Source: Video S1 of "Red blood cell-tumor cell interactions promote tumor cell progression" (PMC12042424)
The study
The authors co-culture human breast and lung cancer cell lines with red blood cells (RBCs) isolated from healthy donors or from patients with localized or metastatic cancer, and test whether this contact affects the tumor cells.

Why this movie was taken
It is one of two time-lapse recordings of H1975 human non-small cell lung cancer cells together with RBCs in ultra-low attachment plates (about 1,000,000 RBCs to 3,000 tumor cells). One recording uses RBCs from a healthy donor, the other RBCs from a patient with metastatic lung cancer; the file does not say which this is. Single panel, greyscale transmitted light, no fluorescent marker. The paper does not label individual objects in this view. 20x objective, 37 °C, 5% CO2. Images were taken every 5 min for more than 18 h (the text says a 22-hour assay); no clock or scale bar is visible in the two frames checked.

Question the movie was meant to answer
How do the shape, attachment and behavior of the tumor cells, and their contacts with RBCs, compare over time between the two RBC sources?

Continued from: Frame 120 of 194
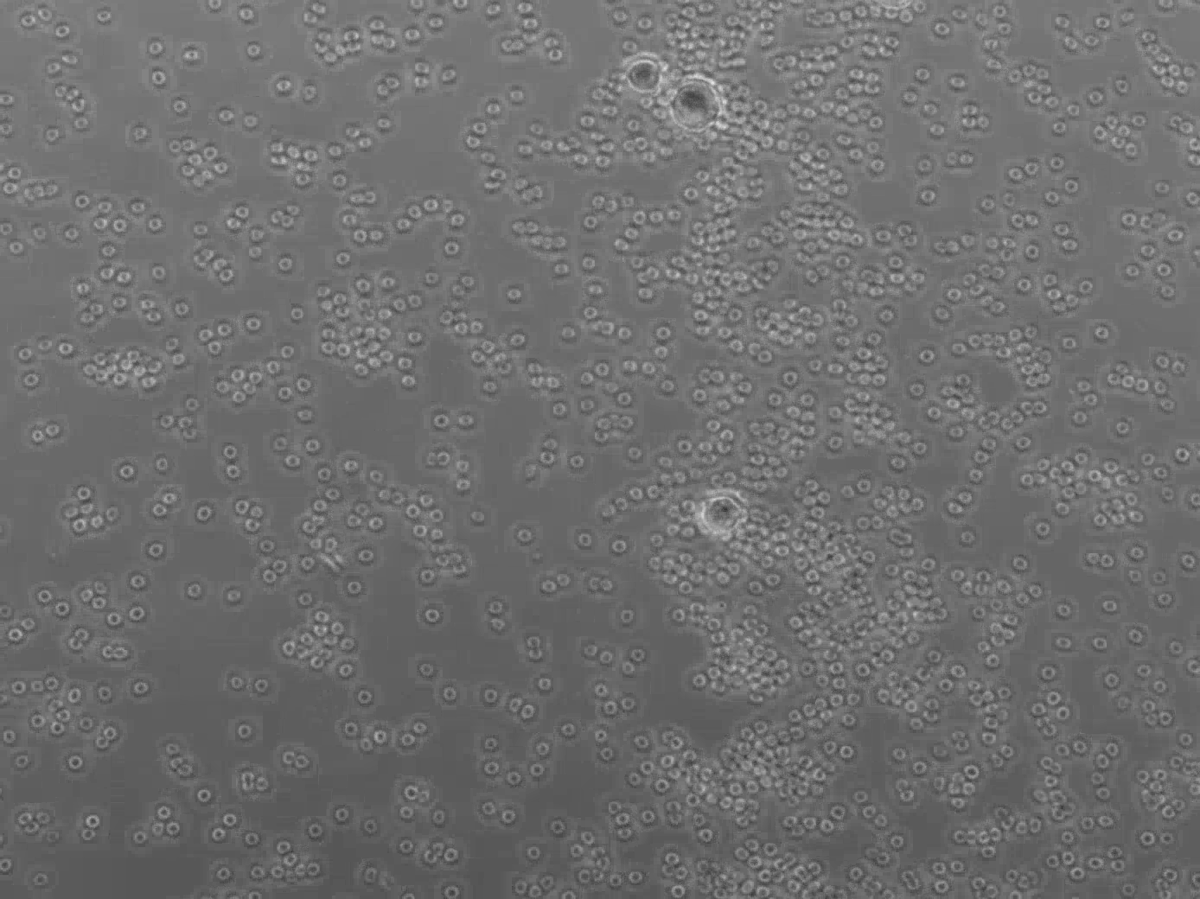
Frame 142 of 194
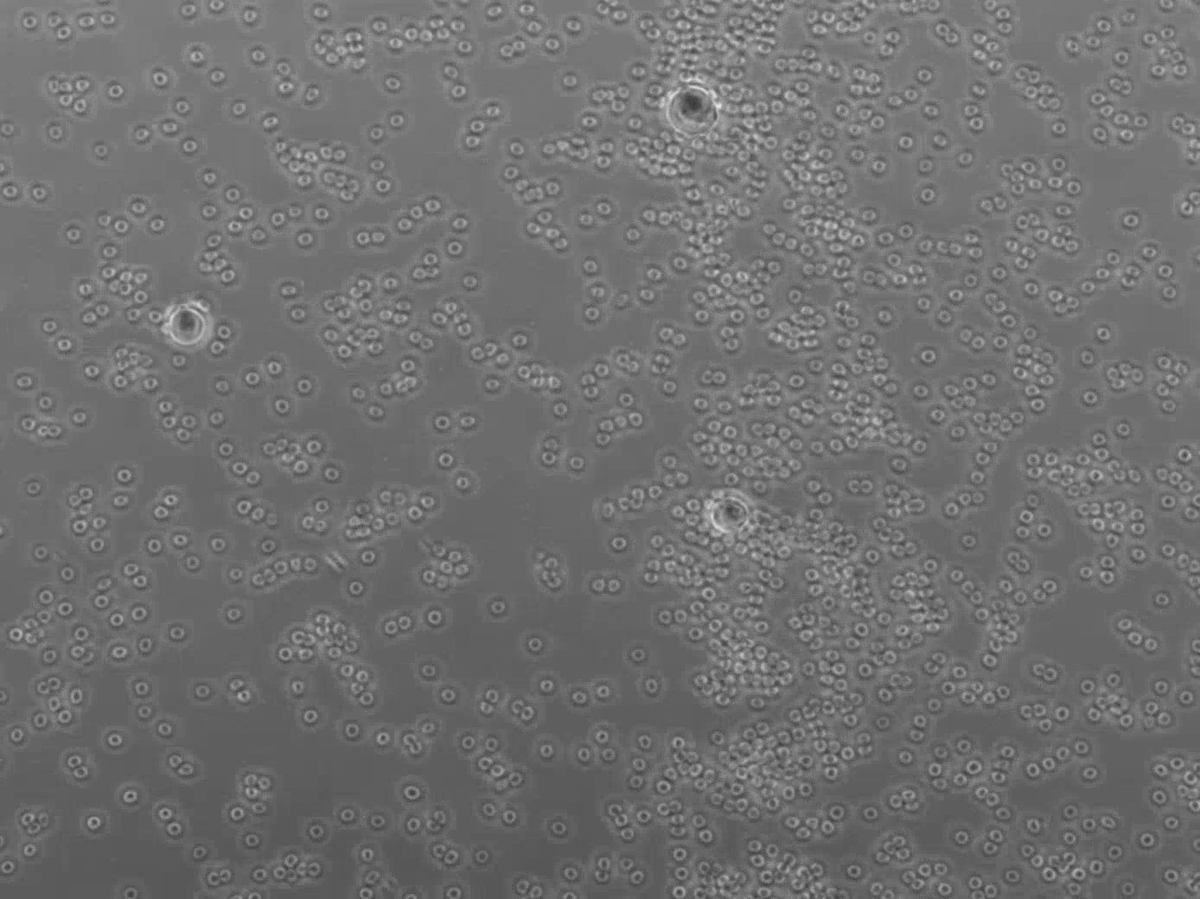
The RBCs lock down during this stretch, a change the steady light of the replay makes plain. The share holding position between frames climbs from about half to more than four fifths, with the dense band fixing first and the sparse side lagging. Gradual adhesion to the floor explains this better than crowding, since isolated discs stop too. The tumor cells are replaying the stretch I described around frame 46, so this is no independent evidence.

The small sphere leaves within the first four frames while its large neighbor shifts by less than one RBC diameter. Whatever held it gave way without pulling on its partner, which favors loose trapping over a firm cadherin junction.

The incoming sphere stays round and nearly stationary for about seven frames with RBCs against its leading side, then advances about six RBC diameters. It moves just as RBCs are becoming fixed, so it is held less firmly than they are. Afterwards RBCs border the front and one flank in a changed arrangement. Rolling with a bound RBC could do this, but exchange of neighbors is as likely, so lasting tumor cell–RBC adhesion remains unproven.

A pair of edge-on streaks, perhaps two RBCs stacked face to face, stays fixed while discs beside it gather into a short row. RBCs remain largely intact.

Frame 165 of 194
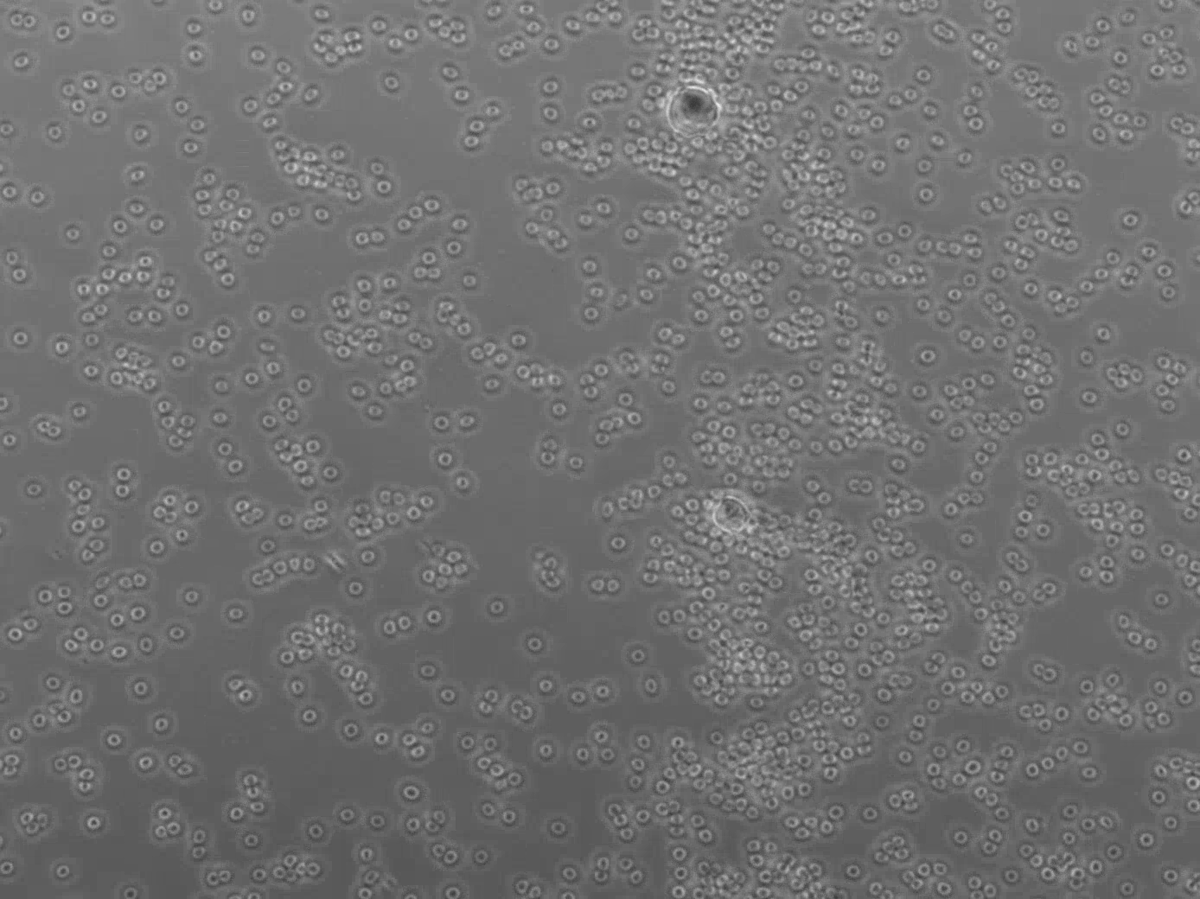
The tumor cells are again replaying earlier events (around frames 45 to 68), so this adds no independent data. The traveling sphere advances about four RBC diameters in one frame, is nearly held for about four frames, then covers roughly 15 in the next four and keeps going until it leaves. It stays round, which fits release from a weak hold followed by passive drift. On its way it brushes the end of an elongated RBC patch without stopping or dragging the patch along, so this contact is not strongly adhesive. A few RBCs do border its leading side or flank for part of the trip.

The RBCs are now mostly fixed: about nine in ten keep their place from frame to frame, and those still regrouping lie mainly on the sparse side, including along the sphere's former path after it has gone. A tumor cell can thus still be moved through a field of floor-held RBCs, which points to weaker anchorage of the tumor cell.

The once rough-edged cell stays put but ends with a thinner bright rim and a paler, grainier center under similar background light. I may have dismissed its dimming as illumination too readily: early flattening or loss of dense contents before its later collapse is possible, although the large cell's rim also thins, so focus may contribute.

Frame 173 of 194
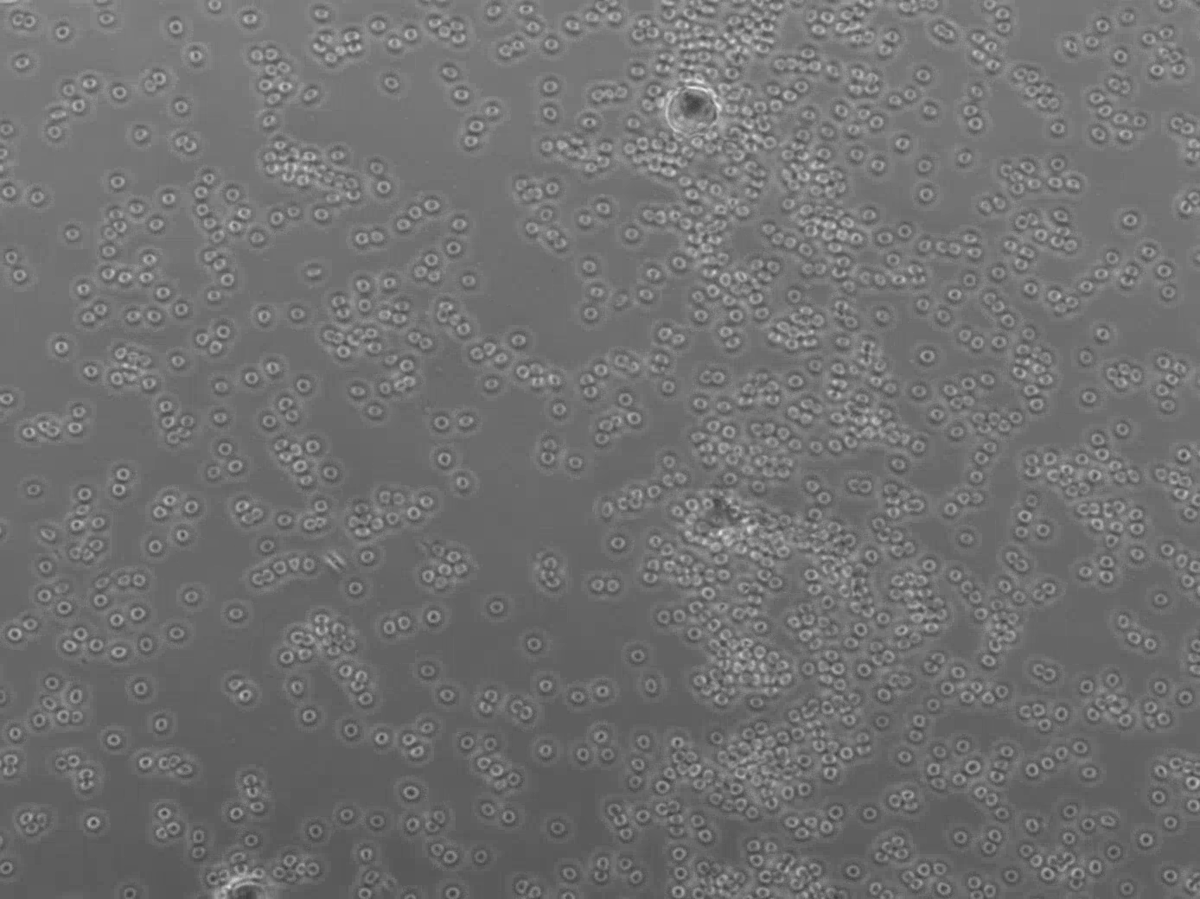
The once rough-edged tumor cell is changing form in the replay of the loss I described at frame 83, so this is not a second event, but the order is clearer. The cell is a compact sphere at first. Its interior turns grainy and its margin ragged, it shifts by about an RBC diameter, and by the fourth frame it is a broad oval. A sharply curved edge then reaches out over RBCs on one side and, a frame later, on another, before the bright rim is lost and a dark, tapered patch remains between RBCs.

Two readings remain open. Blebbing and membrane failure could leave condensed organelles or nuclear material as the dark patch. Alternatively, the alternating curved edges are large blebs or lamellae of a living cell that flattens beneath or between the RBCs and so loses its halo. Late apoptosis, necrosis and spreading cannot be separated without a marker.

Bordering RBCs are displaced but intact, arguing against a general osmotic shock. The large tumor cell remains round and parked, so the change is cell-specific. The incoming tumor body edges into view while more than nine in ten RBCs hold still from frame to frame, which does not favor a general drift carrying it in.

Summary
H1975 cells, denied integrin grip by the low-attachment floor, begin as loose, rounded bodies among settled RBCs. Until about frame 67 they show no clear spreading and move in bouts that fit rolling or drift. Taking 5 min per frame, several gather and separate within the first 1.5 h (frames 1–19). Three are parked by 1 h 45 min (frame 22), and one of these leaves within minutes of 2 h (frames 25–26). Another enters at frame 31 and leaves by about 4 h 40 min (frame 57). Meanwhile the RBCs lock onto the floor: the share keeping its place between frames rises from about half to about nine tenths, mainly over frames 36–53. Of the two tumor cells then parked, one collapses or flattens into a thin patch (frames 68–77) and the other widens late (frames 89–97). A further body enters and advances slowly past fixed RBCs, probably by crawling. I see no wave of RBC lysis.

From frame 98 the same positions recur frame for frame with different optical contrast. This is the same recording again, probably in another focal plane. If 97 frames span over 18 h, all times should be at least doubled.

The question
This movie answers the question partly: it shows behavior with one unidentified RBC source, and its second half is not a second condition. Here most tumor cells stay rounded and weakly attached (frames 1–67), and only late do one or two show signs of attachment (frames 73–97). One pair remains joined while turning (frames 1–9), but most encounters build no lasting clump (frames 9–46). RBC contacts are common and mostly exchangeable; the late body displaces the RBCs it meets. In the companion recording, with roughly 40 tumor cells in view, many cells flatten, elongate and open RBC-free clearings from about its frame 20, while its RBCs lock down less completely. The two recordings therefore differ in attachment and behavior, but they also differ in cell density, neither source is identified, and there is no RBC-free control. No effect of RBCs or cancer status can be inferred.

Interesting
First, the cell that disappears may not have died. Its edge becomes sharply curved and moves from side to side as it thins, and its site goes on changing long afterwards, forming fine converging streaks near the end while surrounding RBCs are still (frames 180–194). A thin, contracting, spread cell would do this; so might settling debris after rupture. I am sure of the change of form, not of the fate. A membrane-impermeant dye, annexin V and an actin label, with and without RBCs, would decide.

Second, tumor cell adhesion seems selective: the pair turns together, whereas a sphere beside the large cell leaves without pulling it along. Differences in cadherin or in contact maturity could explain this. My confidence is moderate, since trapping and flow contribute. Cadherin imaging and blocking, plus controlled shear, would separate these.

Third, the RBCs lock down while bright, compact RBCs become roughly twice as common (frames 1 to 97). Aging into echinocytes or spherocytes, discs tilting as they stick, or adhesive material on the floor could link the two, and the same floor might later support the tumor cells. The arrest is clear in both views; the shape change is less certain because the second view shows it poorly. Focal stacks, ATP and phosphatidylserine assays, and RBCs alone on the same surface would help.

